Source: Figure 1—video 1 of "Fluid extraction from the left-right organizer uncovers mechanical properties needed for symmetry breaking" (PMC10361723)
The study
The authors use a microscope-based micromanipulation setup to withdraw fluid from the left-right organizer (Kupffer's vesicle, KV), a fluid-filled organ with motile cilia, in living zebrafish embryos at different somite stages (ss). They then follow the embryos and score the left-right position of the heart and liver.

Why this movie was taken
It is a close-up of the extraction technique in one embryo at 8 ss; a companion movie shows it at 5 ss. It is a single panel of processed bright-field images at ×10 magnification, with no fluorescent marker. According to the methods, a holding pipette immobilizes the embryo from one side, and a fine glass micropipette (tip under 5 µm) enters from the right, through the dorsal tissue, to reach the KV and apply suction. No drug or mutation is mentioned for this embryo. Frame interval, duration and scale are not stated.

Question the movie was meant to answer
What happens to the KV and the surrounding tissue when a micropipette is used to withdraw fluid from the KV lumen?

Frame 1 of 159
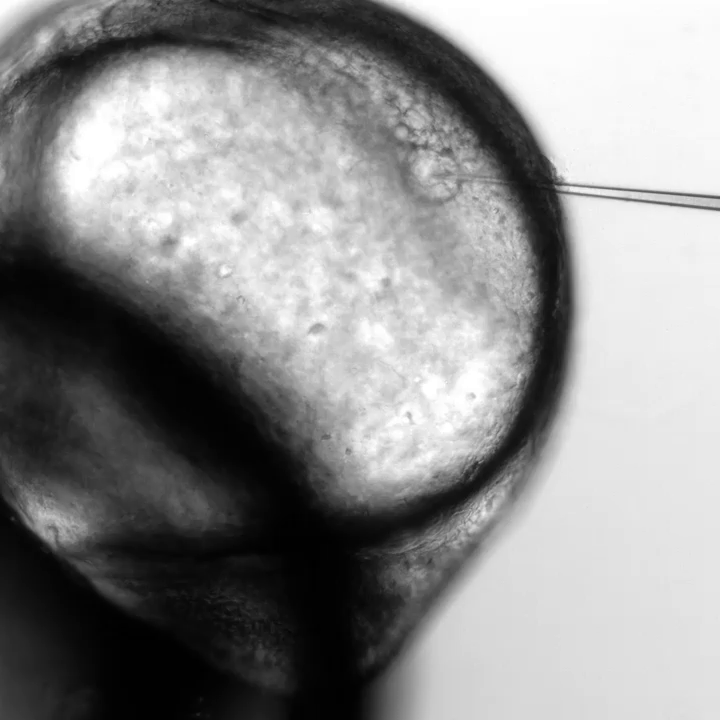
The embryo has an inflated Kupffer's vesicle (KV) in its tailbud, visible in bright field as a rounded compartment with a thin refractile border, lying between the tailbud tissue and the large translucent yolk. From other work, the KV is an epithelial sac derived from dorsal forerunner cells. Its cells secrete chloride through CFTR, and water follows osmotically and opens the lumen. Motile monocilia then rotate in this fluid and drive a directional flow. The flow lowers the Nodal antagonist dand5 on the left, so Nodal signalling spreads through the left lateral plate mesoderm and later guides heart and liver placement. The cilia and flow cannot be resolved here.

Withdrawing the fluid removes the medium the cilia push, along with any signals dissolved in it, and tests whether this stage still depends on them. It also challenges the epithelium mechanically, because luminal pressure probably helps hold the vesicle open.

At the start, the micropipette has already crossed the dorsal tissue and its fine tip reaches the KV, apparently inside the lumen, although a single projection cannot prove its depth. The vesicle keeps its rounded outline, so little fluid has probably left. The surrounding tissue looks intact, with only slight roughness of the surface at the entry point.

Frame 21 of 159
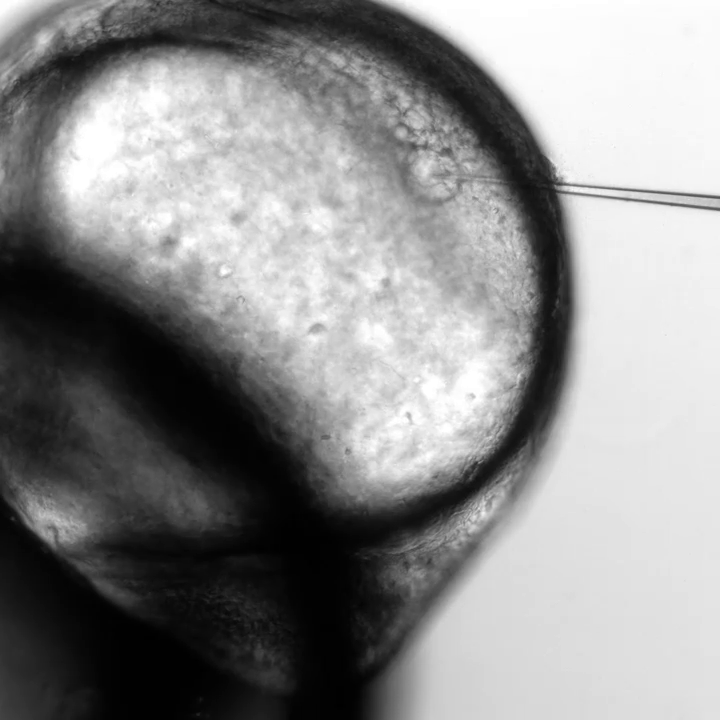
The KV has not visibly drained: it keeps the same rounded outline and size, with the micropipette tip still in place at the vesicle. The puncture alone therefore does not deflate it over this interval. Either the tissue fits tightly enough around the fine tip to prevent a leak, or any loss is too small to see in this projection. Suction has probably not started, or is still too weak to draw out a visible volume; the frames cannot separate these.

The row of bright, rounded cells beside the KV, the dorsal tissue along the pipette track and the neighbouring yolk also hold their shape and position, so the embryo is mechanically stable. This gives a useful baseline: a later shrinkage with the tip held still would point to fluid withdrawal rather than to the penetration itself.

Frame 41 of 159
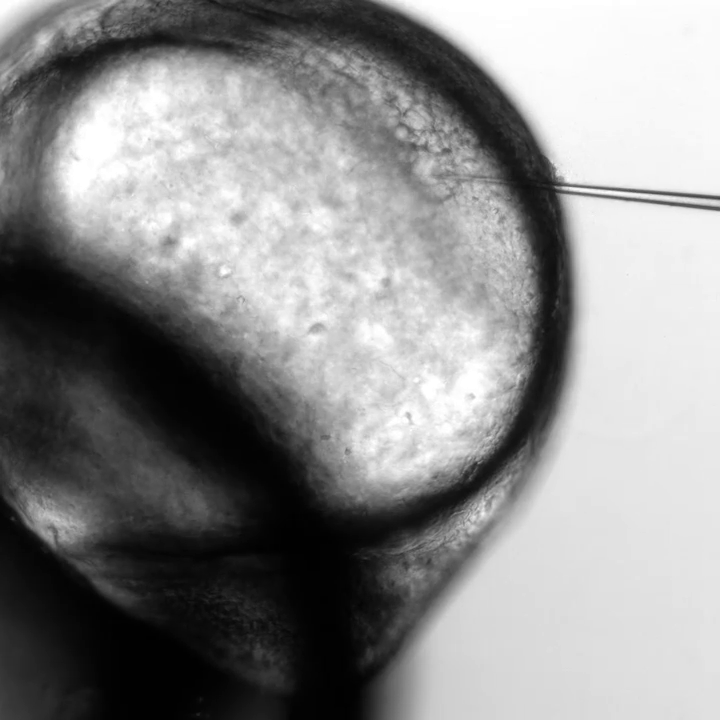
The KV is now losing its fluid to suction, and its epithelium is closing inward. The vesicle stays rounded for about two thirds of the interval, then shrinks over the last seven or so frames. The wall facing the yolk moves in farthest, while a short segment of wall near the puncture stays almost where it was, leaving a small, irregular outline around the tip. As the shrinkage begins, the contents of the pipette shaft change optically from one frame to the next, as if a liquid interface had swept along it, so withdrawal and collapse start together. The tip barely moves, so withdrawal explains the collapse better than penetration, the comparison set up by the earlier baseline. A focus shift is unlikely because the yolk and tissue around the KV stay sharp.

The sudden onset after a long stable period, followed by steady shrinkage, suggests bulk flow into the pipette, not reduced secretion or slow reabsorption. With luminal pressure falling, the flexible wall probably folds inward. The rounded cells beside the KV, dorsal tissue and yolk keep their places, so deformation is concentrated at the KV. Ciliary flow should be impaired as the lumen empties, but cannot be seen here.

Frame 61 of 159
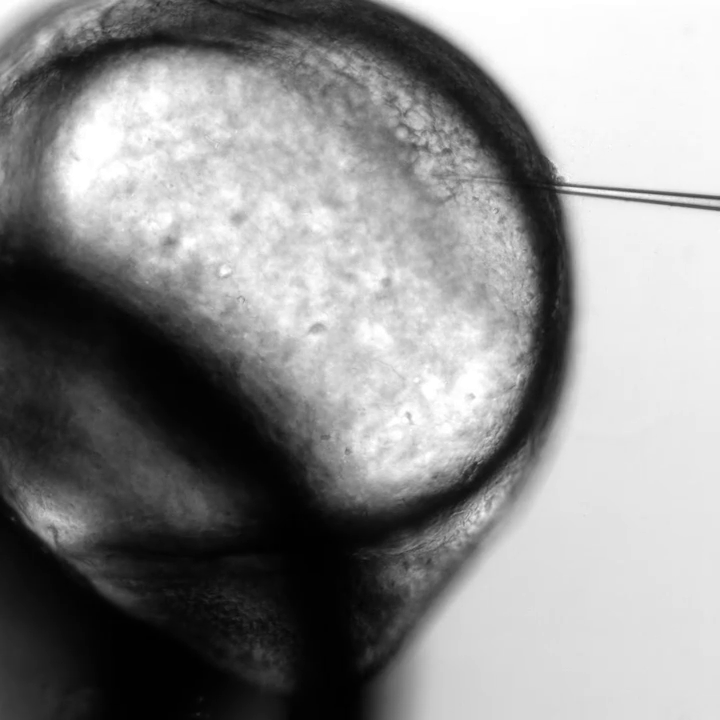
The KV finishes emptying and then stays collapsed: the last small loss of its rounded outline comes in the first few frames, after which the epithelium holds the same small, irregular outline around the pipette tip with no lumen reopening. Probably little free fluid remains to withdraw, or the inward-folded wall now rests against the tip and restricts further flow. Bright field cannot exclude a thin residual lumen.

Maintained suction would hold the vesicle closed. Even without it, refilling would depend on chloride secretion and osmotic water entry, which inflate the KV over hours in normal development and are probably too slow to show here, though the frame interval is unknown.

The neighbouring rounded cells, dorsal tissue and yolk keep their positions and are not visibly pulled toward the tip. This supports the earlier reading that the deformation is confined to the KV, with no visible tearing or yolk leakage.

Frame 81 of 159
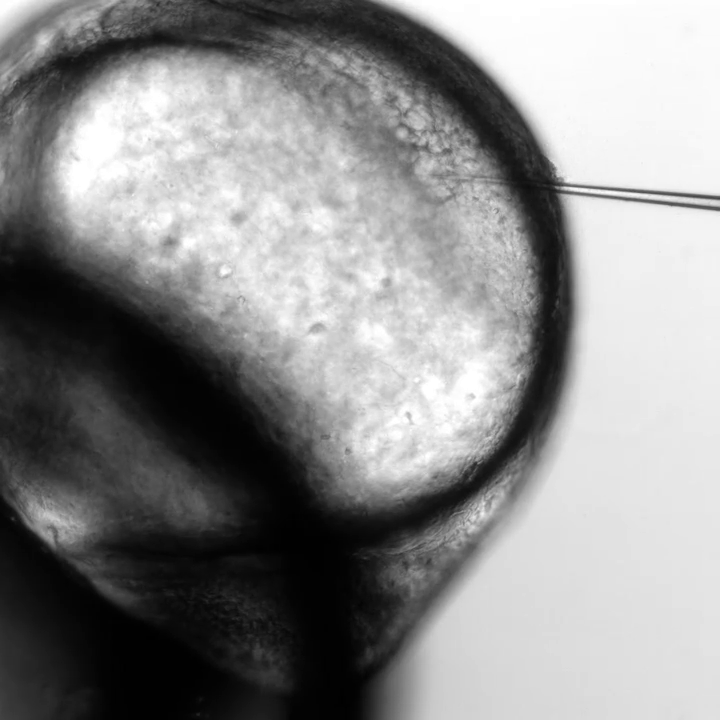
The KV remains collapsed, with no visible refilling or further shrinkage: its epithelium still forms only the small, irregular outline at the pipette tip. The vesicle has therefore settled into a stable emptied state rather than draining slowly or springing open again. If the wall were stiff enough to recoil outward, it would probably do so soon after suction stopped. However, the tip is still in place and the applied pressure is unknown, so these frames cannot tell a slack wall from one still held closed by suction.

The neighbouring rounded cells, the dorsal tissue along the pipette track and the yolk also hold their shape and position. No tissue is visibly drawn toward the tip, so any remaining suction is too weak, or too well blocked by the folded wall, to deform them. Whether the KV cells themselves remain healthy, or their cilia still beat, cannot be judged here.

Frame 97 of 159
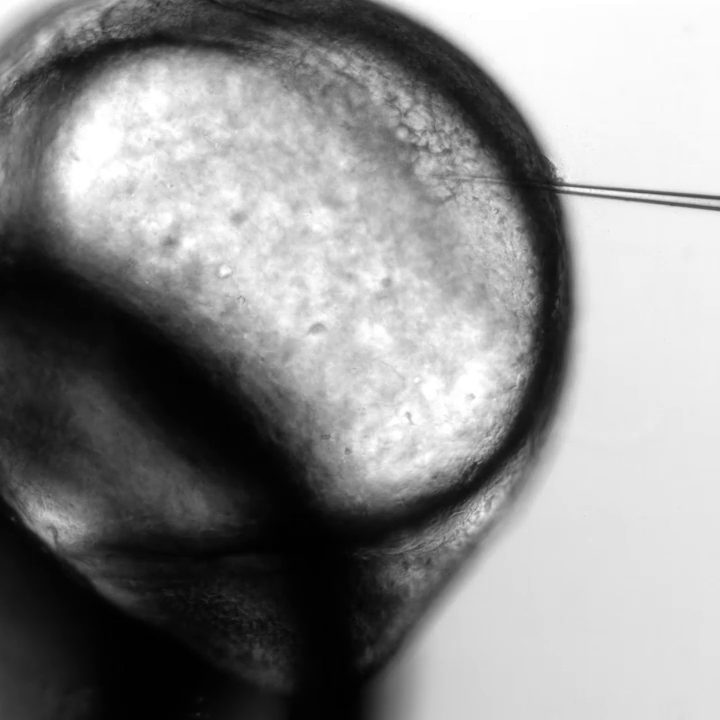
The KV stays emptied, and nothing in the embryo visibly changes: its epithelium keeps the same small, irregular outline at the pipette tip, with no lumen reopening. Any fluid the KV cells still secrete is therefore too little to separate the walls over this interval, or is being removed through the pipette as fast as it enters. The stationary tip leaves both possibilities open, so the absence of refilling does not show that the epithelium has lost its ability to secrete.

The neighbouring rounded cells, the dorsal tissue around the pipette track and the yolk also remain in place. Persistent closure without visible spreading damage extends the earlier evidence that the mechanical effect is local. Withdrawing the pipette would be a more informative test, because it would show whether the wall springs back once suction is gone and whether the puncture track seals.

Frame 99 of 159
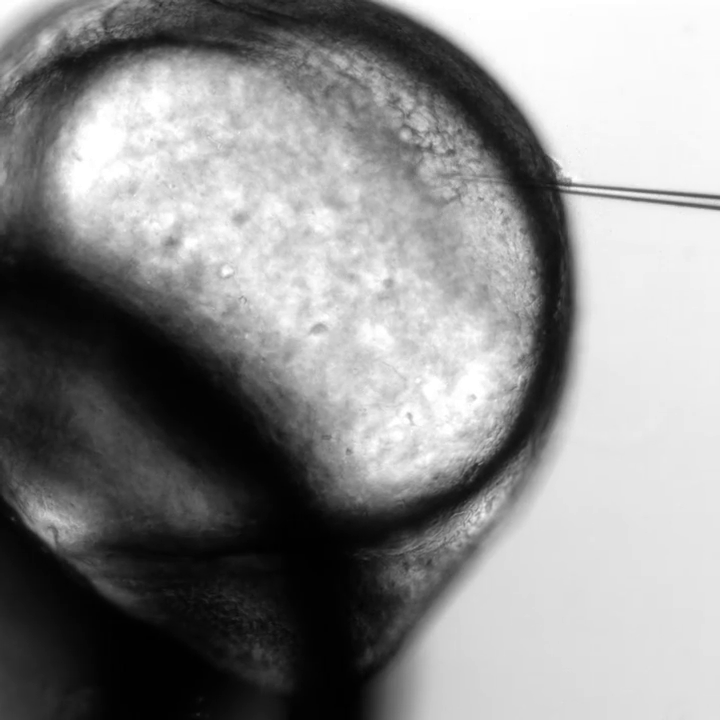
The dorsal tissue along the whole puncture track is being pulled outward as the pipette starts to withdraw. In the last two frames the small clump of surface material rides out along the shaft by roughly a sixth of the inflated KV's width. The surface at the entry point, the emptied KV and the rounded cells beside it all follow by about a third of that distance, and the yolk by only about half as much again as little as they do. Because the deep tissue moves at least as far as the surface, the glass grips the tissue along its length, including around the KV, rather than only at the skin. A movement of the whole embryo would not explain why the yolk lags. The same close fit could have limited leakage around the shaft earlier.

The fine tip still lies within the tissue, and the KV shows no rounded lumen reopening. This is not yet a test of wall recoil: the tip has not cleared the vesicle, and remaining suction is unknown. The neighbouring cells keep their arrangement, with no visible tear or yolk leakage, so the tissue takes up the pull elastically or by slipping on the glass.

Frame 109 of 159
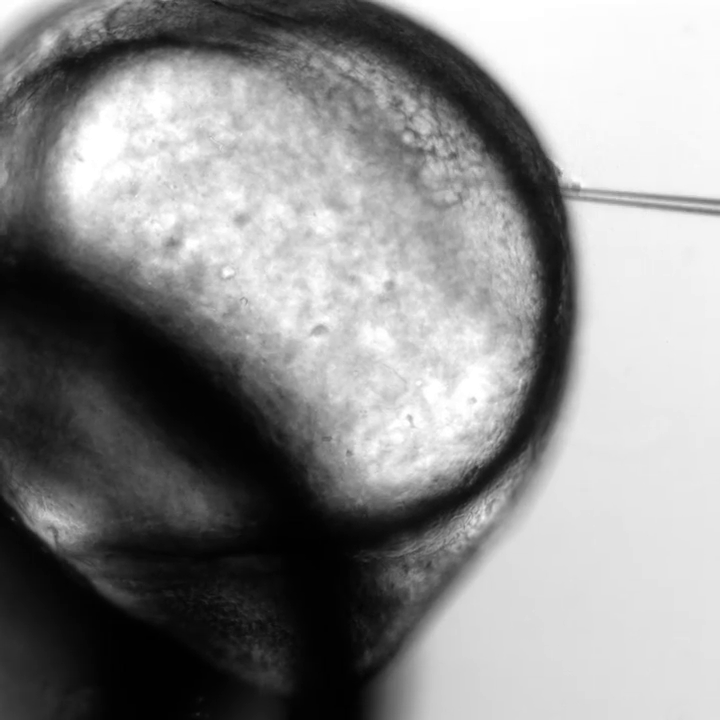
The dorsal tissue is carried along by the pipette, first slightly outward and then sideways, while the emptied KV shows no rounded lumen reopening. The embryo is still for most of the interval. The glass then backs out a little, with the cells around the KV following by a small fraction of the KV's width. In the last two frames the shaft swings sideways, away from the row of rounded cells, and drags the tissue with it: the entry point moves about as far as the glass, the emptied KV somewhat less and the yolk least. The tissue therefore grips the glass firmly enough to be levered by it, and the softer yolk takes up the difference.

The fine tip is no longer visible among the cells at the KV, and the shaft outside blurs while the embryo stays fairly sharp, so the glass has also changed depth. It may simply be hidden, so recoil is not cleanly tested. The rounded cells keep their arrangement and no yolk escapes, but whether the track has sealed cannot be seen.

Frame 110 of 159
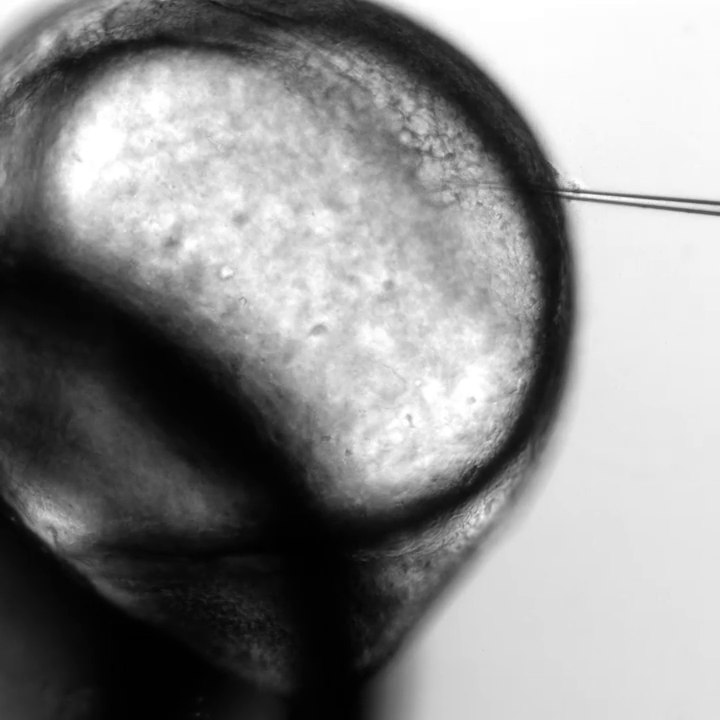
The tissue around the KV springs or is pushed partly back inward in this single step, and the KV remains emptied. The rounded cells and the emptied vesicle return by about a twentieth of the inflated KV's width, the entry point by less and the yolk least, while the sideways displacement remains. The tissue may be recoiling along glass that has slipped, or the glass may have eased inward; these frames do not separate the two.

The tip and shaft are visible again among the rounded cells, and no rounded lumen has opened around them. The tip's brief disappearance is therefore better explained by the glass or focal plane shifting in depth than by withdrawal and re-entry along the same track in so short a step. The cells keep their arrangement through this, with no tear or yolk leak, so the deeper tissue tolerates small movements of the thin shaft. With the glass still in the tissue and suction unknown, the lack of refilling still cannot show whether the KV wall is slack or held closed, nor whether the puncture can seal.

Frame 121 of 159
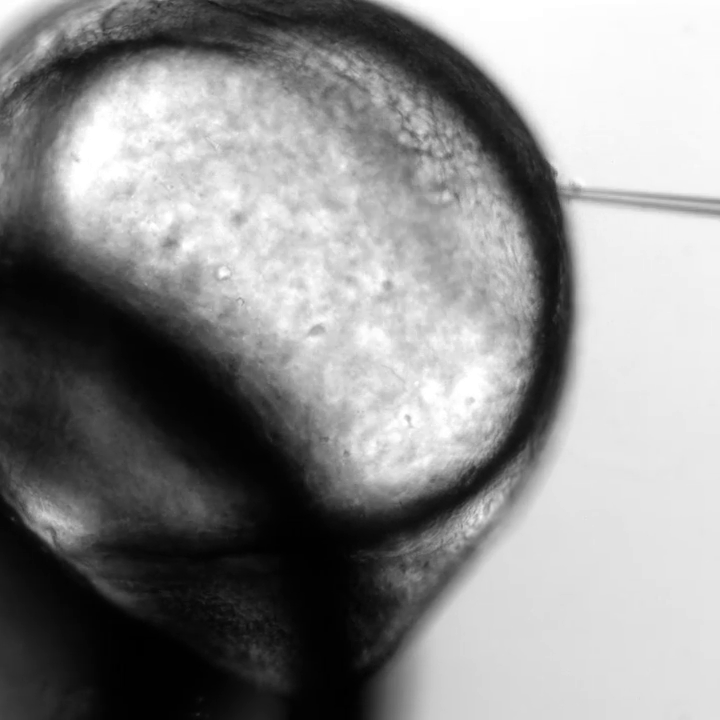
The KV shows no rounded lumen reopening, so its epithelium remains collapsed around or beside the pipette track. The embryo and glass are nearly still until the last two frames. The fine tip then disappears from among the rounded cells and the shaft outside blurs, much like the brief change seen earlier.

This time the tissue also looks different: the rounded cells lose contrast, and a finer, streaked cell texture appears beside the track. The whole embryo shifts slightly inward, the yolk more than the cells near the KV or the embryo's edge. A change in focal depth, bringing another cell layer into view, probably explains the new texture, and the unequal shift fits either refocusing or a slight tilt of the embryo. The streaks should therefore not be read as cells stretching or remodelling.

The shaft outside keeps its line and thickness and still meets the surface beside the clinging material, so the glass has not visibly withdrawn. No gap or yolk leakage is visible at the entry point, but recoil and sealing remain untested.

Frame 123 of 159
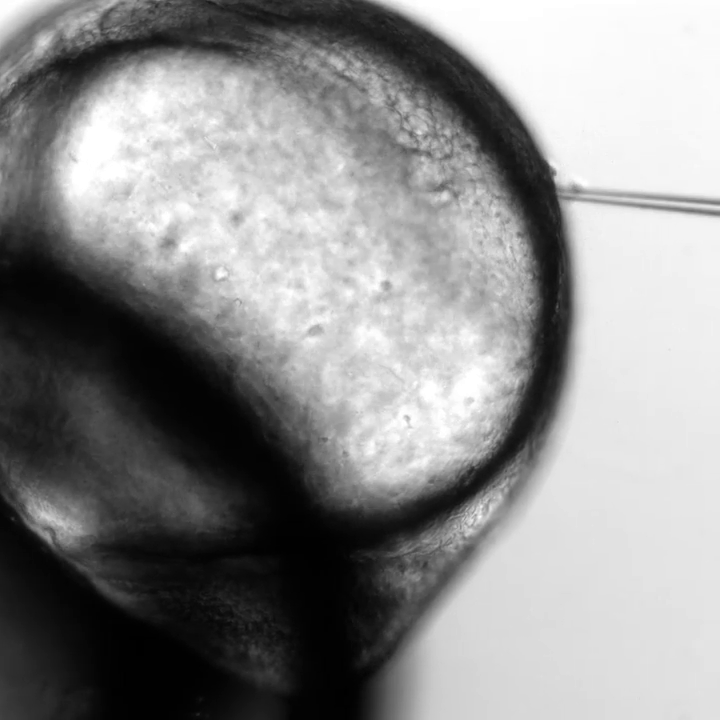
The KV still shows no large reopened lumen as another focal depth comes into view. The rounded cells regain sharp borders over these frames, while the streaked texture beside the track gives way to rounded cell outlines. This reversal supports the earlier view that the streaks came from another cell layer, not from stretching. A small irregular fold persists at the end of the row of rounded cells, probably the remnant of the emptied vesicle.

The embryo continues to shift slightly inward, again with the yolk ahead of the cells near the KV, as expected if the embryo is tilting a little or is still being refocused. The shaft outside sharpens slightly, yet the fine tip is not clearly visible among the cells. It more likely lies just above or below this plane than drawn back, because the shaft keeps its position and thickness outside the embryo. The surface tissue still meets the glass, and neither the cells nor the yolk shows a tear or leak, but sealing of the track remains untested.

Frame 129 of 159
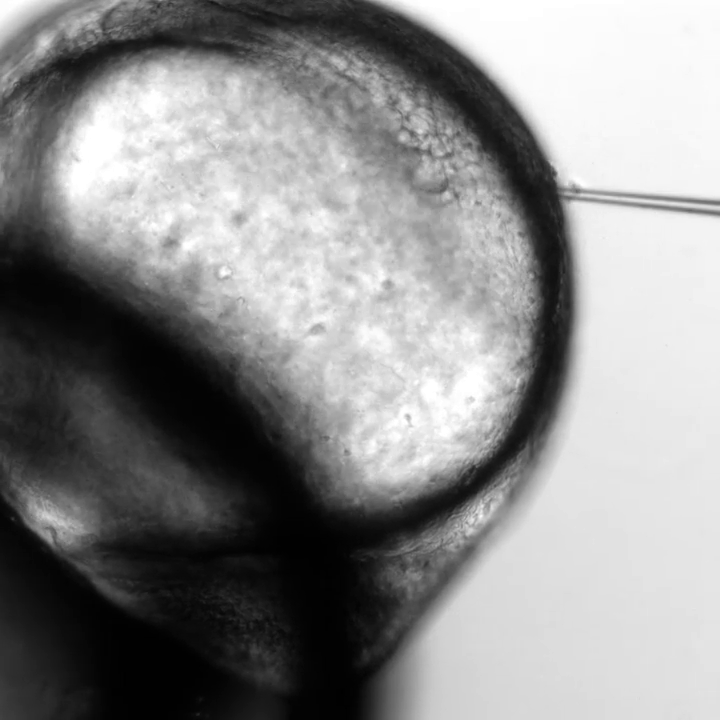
The emptied KV probably keeps a residual pocket, because a compact, rounded outline with a smooth lower border now stands out within the site of the former lumen, where only an irregular fold was clear before. It is about three fifths as wide as the inflated vesicle, so if it is a round pocket it could hold roughly a fifth to a quarter of the original volume. It is much broader than the small rounded cells nearby, but about as broad as the largest rounded body in the row, so a cluster of cells cannot be excluded. The outline sharpens together with neighbouring cells, so a change in focal depth explains its appearance better than refilling, though slight reopening cannot be ruled out. "No reopened lumen" should therefore be read as no large lumen.

The fine tip is still not seen among these cells, and the shaft meets the surface as before. The embryo shifts back toward the pipette, the yolk slightly more than the cells, reversing the earlier inward shift. The cells keep their arrangement and no leak appears, so the tissue remains mechanically intact. Full recoil and sealing are still untested.

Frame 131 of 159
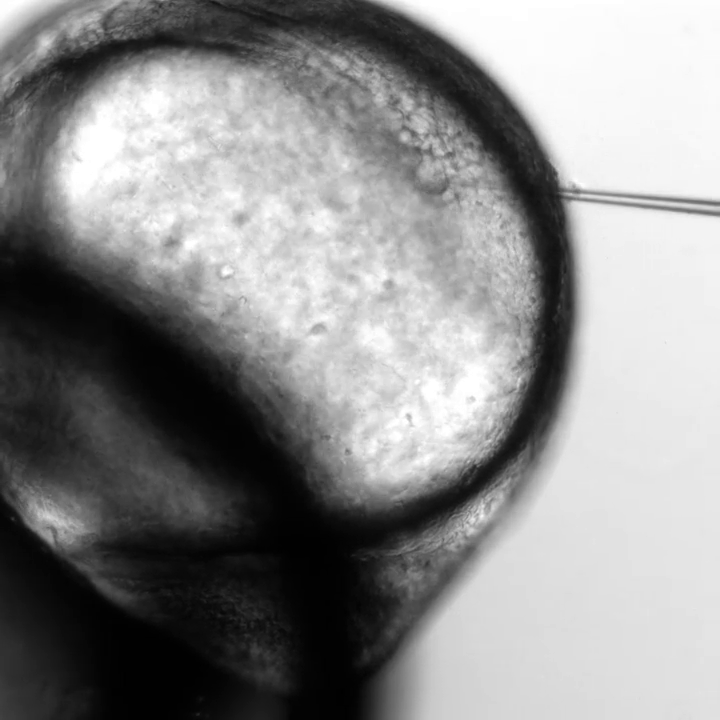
The emptied KV does not refill. The rounded outline at the end of the row of rounded cells stays about the same size, and only its lower border softens as the focal depth appears to shift. Since it persists without growing, it fits a residual pocket or a cluster of cells better than a vesicle reopening elastically, though bright field cannot tell which.

In the last step, a faint straight trace appears inside the tissue, running from the entry point toward this outline. It lines up with the shaft outside, so the glass probably still lies in its track, although the tip itself is not resolved. The yolk and neighbouring cells drift a little farther back toward the pipette, continuing the return of the embryo after its earlier inward shift. No leak appears, so the tissue still tolerates the pipette. Recoil and sealing remain untested.

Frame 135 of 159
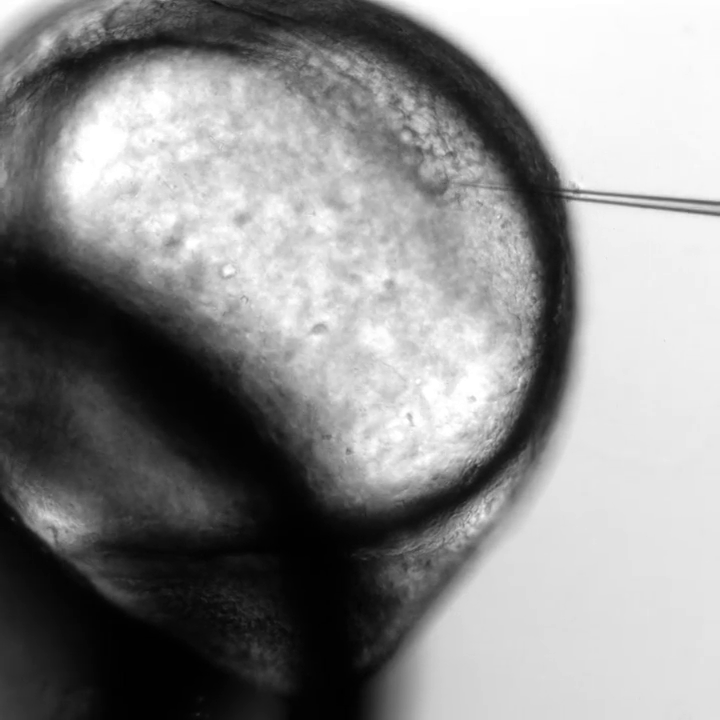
The KV stays collapsed, with no sign of refilling: the rounded outline at the end of the row of rounded cells keeps its size, whether it is a residual pocket or a cluster of cells. The micropipette now clearly lies in its track, because the faint trace seen earlier has sharpened into a thin straight line continuous with the shaft and ending at the edge of this outline. Its tip lay near the middle of the inflated vesicle at the start, so it has backed out to the vesicle's margin and its visible end may lie just outside any residual lumen.

The KV, cells and yolk drift slightly toward the pipette together, while the clinging surface material does not move outward along the shaft. The tissue and glass therefore show no sign of further retraction here, only of the embryo settling back. The cells and yolk hold their arrangement and no leak appears. With the glass still in place, wall recoil and sealing of the puncture remain untested.

